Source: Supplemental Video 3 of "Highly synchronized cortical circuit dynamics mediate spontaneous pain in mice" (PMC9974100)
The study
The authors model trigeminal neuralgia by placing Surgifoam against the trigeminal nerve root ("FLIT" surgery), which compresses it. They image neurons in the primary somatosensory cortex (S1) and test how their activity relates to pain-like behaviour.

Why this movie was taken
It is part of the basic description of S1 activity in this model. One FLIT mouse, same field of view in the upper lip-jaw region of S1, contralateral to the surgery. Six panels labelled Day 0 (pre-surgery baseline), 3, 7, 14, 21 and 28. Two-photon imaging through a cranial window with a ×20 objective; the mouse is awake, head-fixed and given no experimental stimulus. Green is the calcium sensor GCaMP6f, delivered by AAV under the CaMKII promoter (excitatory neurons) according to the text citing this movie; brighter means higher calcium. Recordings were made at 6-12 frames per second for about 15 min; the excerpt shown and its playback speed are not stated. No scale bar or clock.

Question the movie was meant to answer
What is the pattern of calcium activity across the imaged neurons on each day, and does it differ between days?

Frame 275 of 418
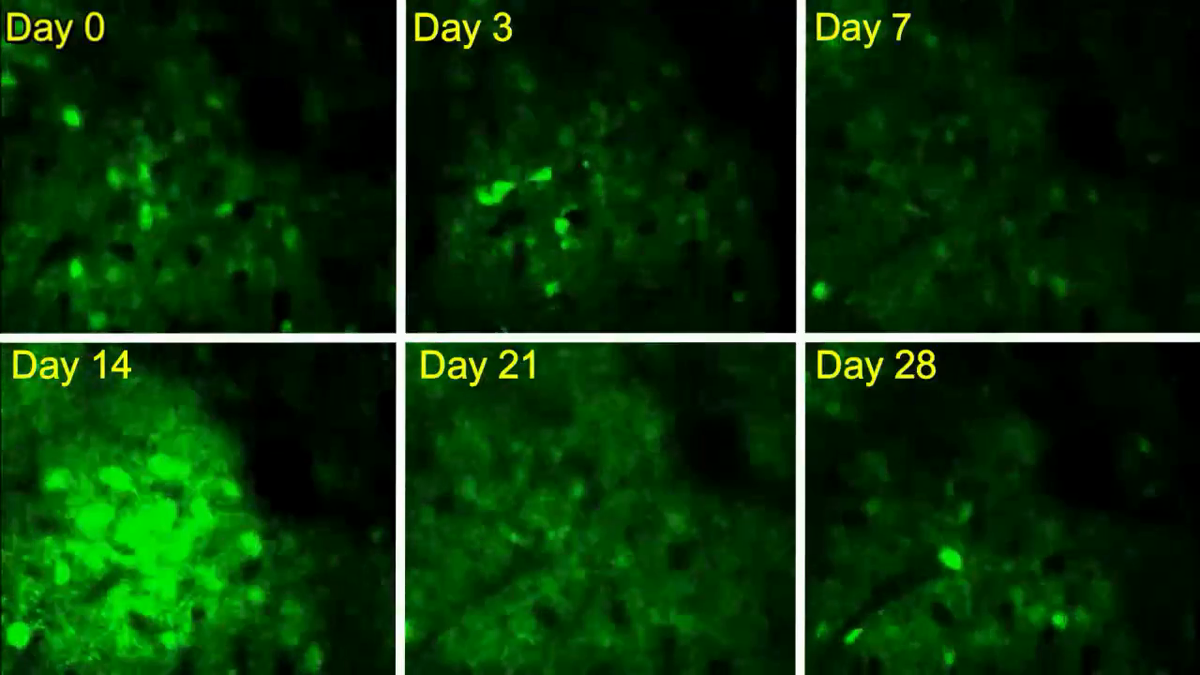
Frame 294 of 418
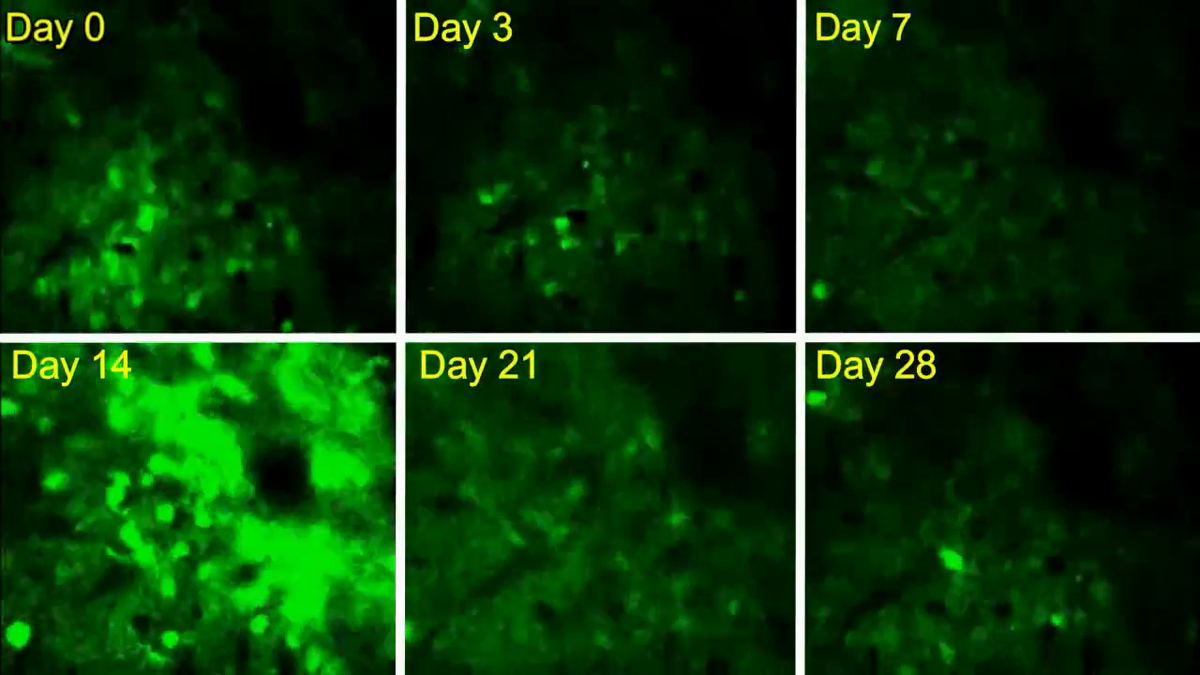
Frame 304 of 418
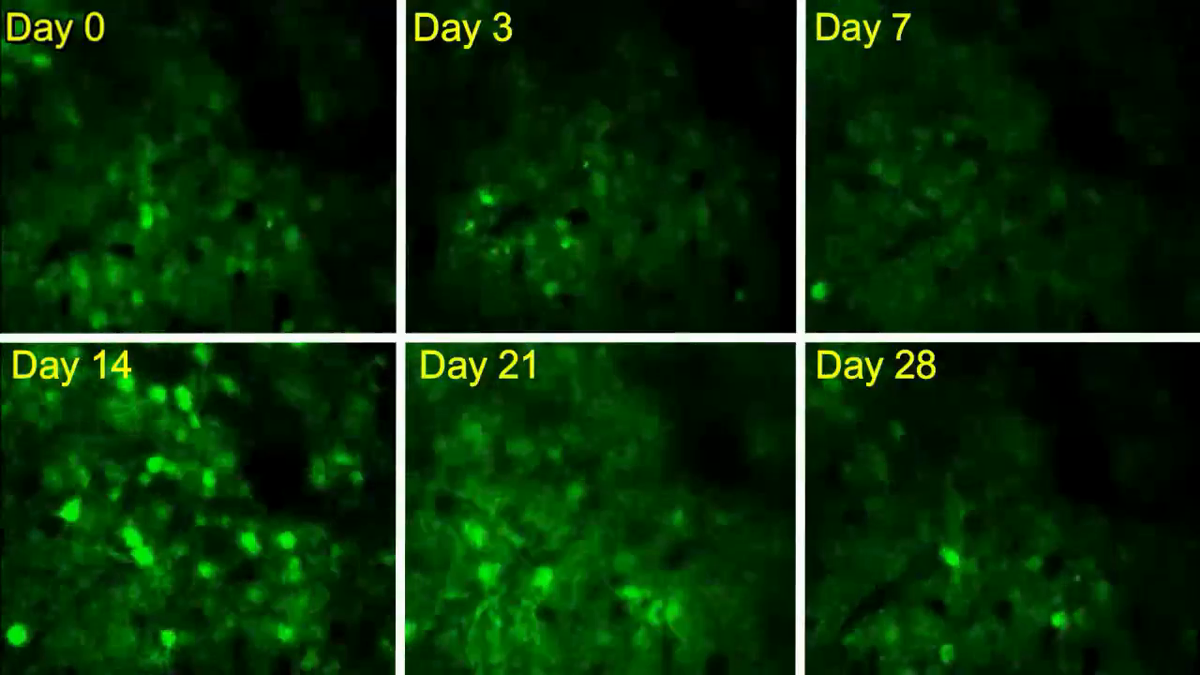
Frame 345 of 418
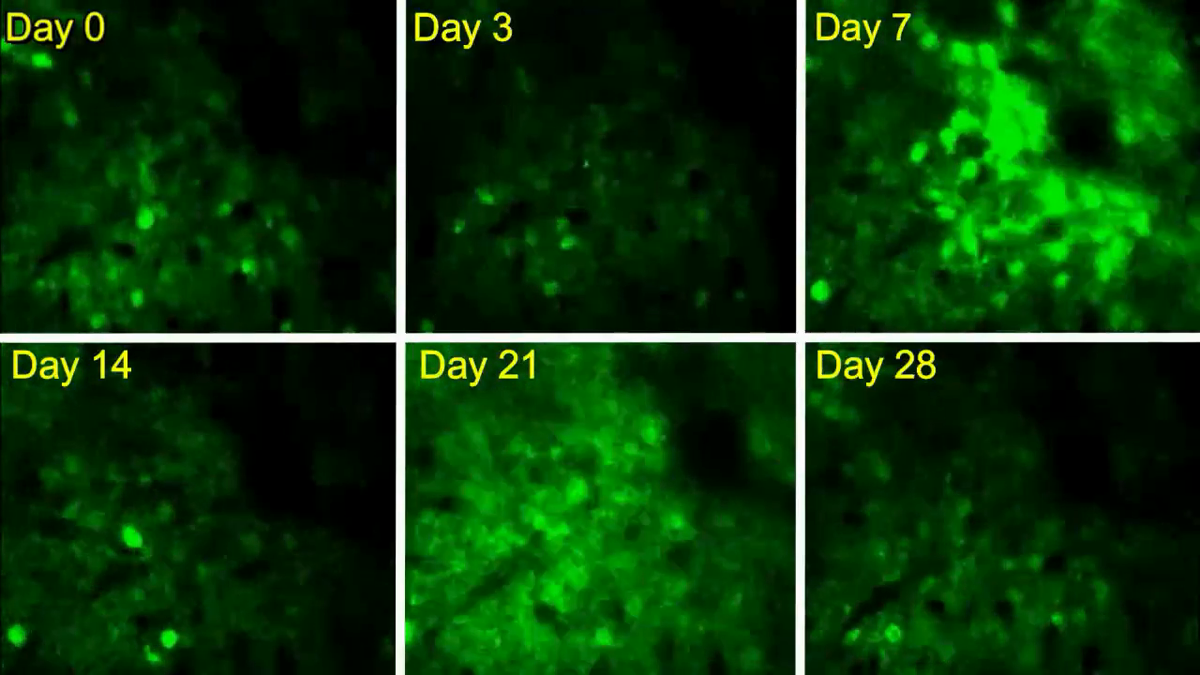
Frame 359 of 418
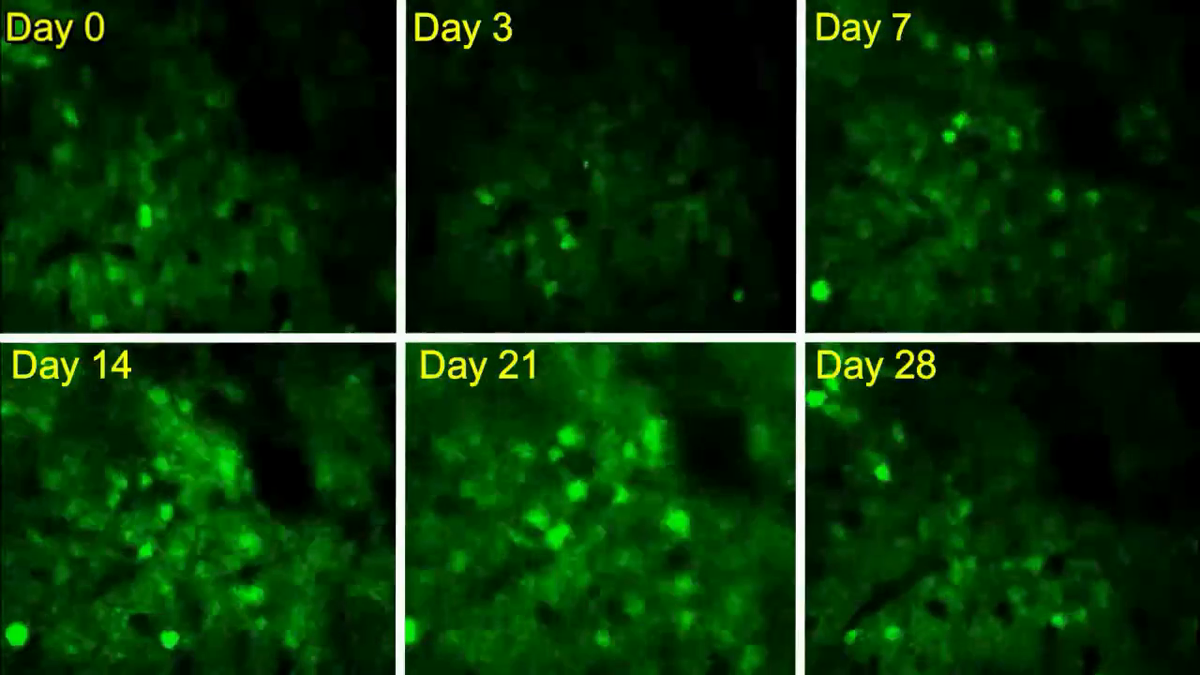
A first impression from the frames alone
A neuron appears to switch to lasting high calcium after a large burst. Seen: this soma does not stand out in the quiet frames before the third Day 14 burst (for example 61, 254, 265). It is distinct once the burst breaks up (304 to 316). It then remains bright in the quiet frames 326 to 356 and is still bright at 417 to 418, after its neighbours have dimmed. Other somata decay within a few tens of frames. Inference: the burst may have pushed this cell into persistent firing, failed calcium clearance or injury. A step change in one identified cell differs from a soma that is always bright through high sensor expression.

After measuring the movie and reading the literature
One neuron stays lit after a burst
In the cortex of one mouse with nerve-injury pain, one nerve cell that had been dark lit up as a large group burst began and stayed bright to the end of the recording, while almost all its neighbours dimmed; the movie cannot show whether it was firing, injured or just slow to recover.

One neuron in one mouse does what the first reader described, with one correction: it lights up as the burst begins, not after it. On Day 14 a soma at the lower edge of the field sits at 50-55 grey levels against 42-43 around it for about 200 frames, then goes from 84 to 193 to 225 between frames 269 and 271. It rose only with local haze in the first two bursts. It stays bright for all 149 remaining frames. Its core is clipped by the display, but its unclipped shoulder does not fade.

This is rare. Across nine bursts on five days, 4 of 438 recruited somata keep over half their signal at a comparable delay: two in this burst, two on Day 28, none in the other seven. The count misses at least one cell, at (132,197). The others that could be followed end before the movie does; a Day 28 cell returns fully to baseline. Two on Day 14 end at or just before frame 351, where a sudden field-wide change may be a cut, so I make no claim that endings are all-or-none.

The main doubt is depth. The field does not jump sideways, dark holes keep their positions, and the tissue does not move toward the one displaced plane the movie shows. But fine texture near the cell drops below its pre-burst range (0.836 against at least 0.910), and local dark structure drops too (0.86-0.90 against at least 0.94). Altered activity could do the first, and a small movement in another direction could do both. I put a shift at about 17%.

What is seen is a lasting increase in brightness that starts with a burst. That it is calcium in the same cell is the most likely reading. Why it lasts is untested: clipping hides spikes and the nucleus, and Days 21 and 28 do not clearly show the same plane, so neither persistent firing nor injury can be confirmed. The few similar cells recover, which favours slow recovery. Minutes of duration are inferred from the paper's event rate.

I found no such cell in the paper's text passages read or in its imaging figures, Figs 2, 3, 5, 6, S5, S9 and S10. Its sliding baseline would tend to flatten one. The nearest known result is sustained calcium in some cortical neurons after spreading depolarization. New is only the setting and the visible moment of onset. The raw, unclipped 15-minute recording would decide.

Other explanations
1. Small depth or tissue shift during the burst bringing a bright cell into view, about 17%. For: texture and dark structure change beyond the pre-burst range; displaced frames change which somata are seen. Against: no in-plane jump, dark holes and corner soma stay, no movement toward the one known displaced plane. On Day 28 the texture also fell to 0.668 after a burst and later returned to 0.955, so such a fall need not be permanent; it does not tell activity from movement.
2. Calcium overload or injury without recovery, about 13%. For: round, clipped, no decay. Against: the few similar cells recover; no swelling is resolved; fate cannot be followed.
3. Always bright through high sensor expression: excluded in the pre-burst plane (dark for about 200 frames); survives only as part of rival 1.
4. Editing artefact or other, about 8%. A sudden field-wide change at 350/351 in the Day 14 panel, when two plateaus end together, may be a cut; it affects duration and those two endings, not the step at 270.

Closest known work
Nearest: PMC4857403 (passages opened): in mouse cortex in vivo after ischaemia, some neurons keep rising calcium after spreading depolarization while others return near baseline. Same: lasting single-cell calcium after a large network event. Left as new: one cell, in S1 of a pain model without stroke, seen to step at burst onset.
PMC11232372 (passages opened): neonatal S1 slices; GCaMP-filled neurons with lasting calcium load go with cell death and do not join seizure activity. Differs: slice trauma; the passages read do not show a switch during a burst.
PMC10809036 (passages opened): awake two-photon seizure imaging; no minutes-long single-cell plateau in the passages read.
PMC11265795 (passages opened): aberrant hippocampal waves from AAV sensors, not seen in neocortex.
PMC12502544 (listing only): persistent calcium in dendritic beads after seizure-like activity.
None of the searches listed this in S1 of neuropathic pain mice.

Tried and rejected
Depth-shift tests: no in-plane jump, but texture and local dark structure leave the pre-burst range, so not rejected. Claim of an all-or-none state: withdrawn; clipping and a possible cut at 350/351 could both make endings look abrupt. Claim that the paper's analysis hides such cells: kept only as an inference, since raw traces are not available. Following the cell to Days 21 and 28: alignment to Day 14 is good only for Day 7. Filled nucleus, transients on the plateau and response to burst 4: undecidable through clipping. A fixed-threshold run-length census flagged many constantly bright cells and was replaced by retained fraction, which itself misses at least one cell.

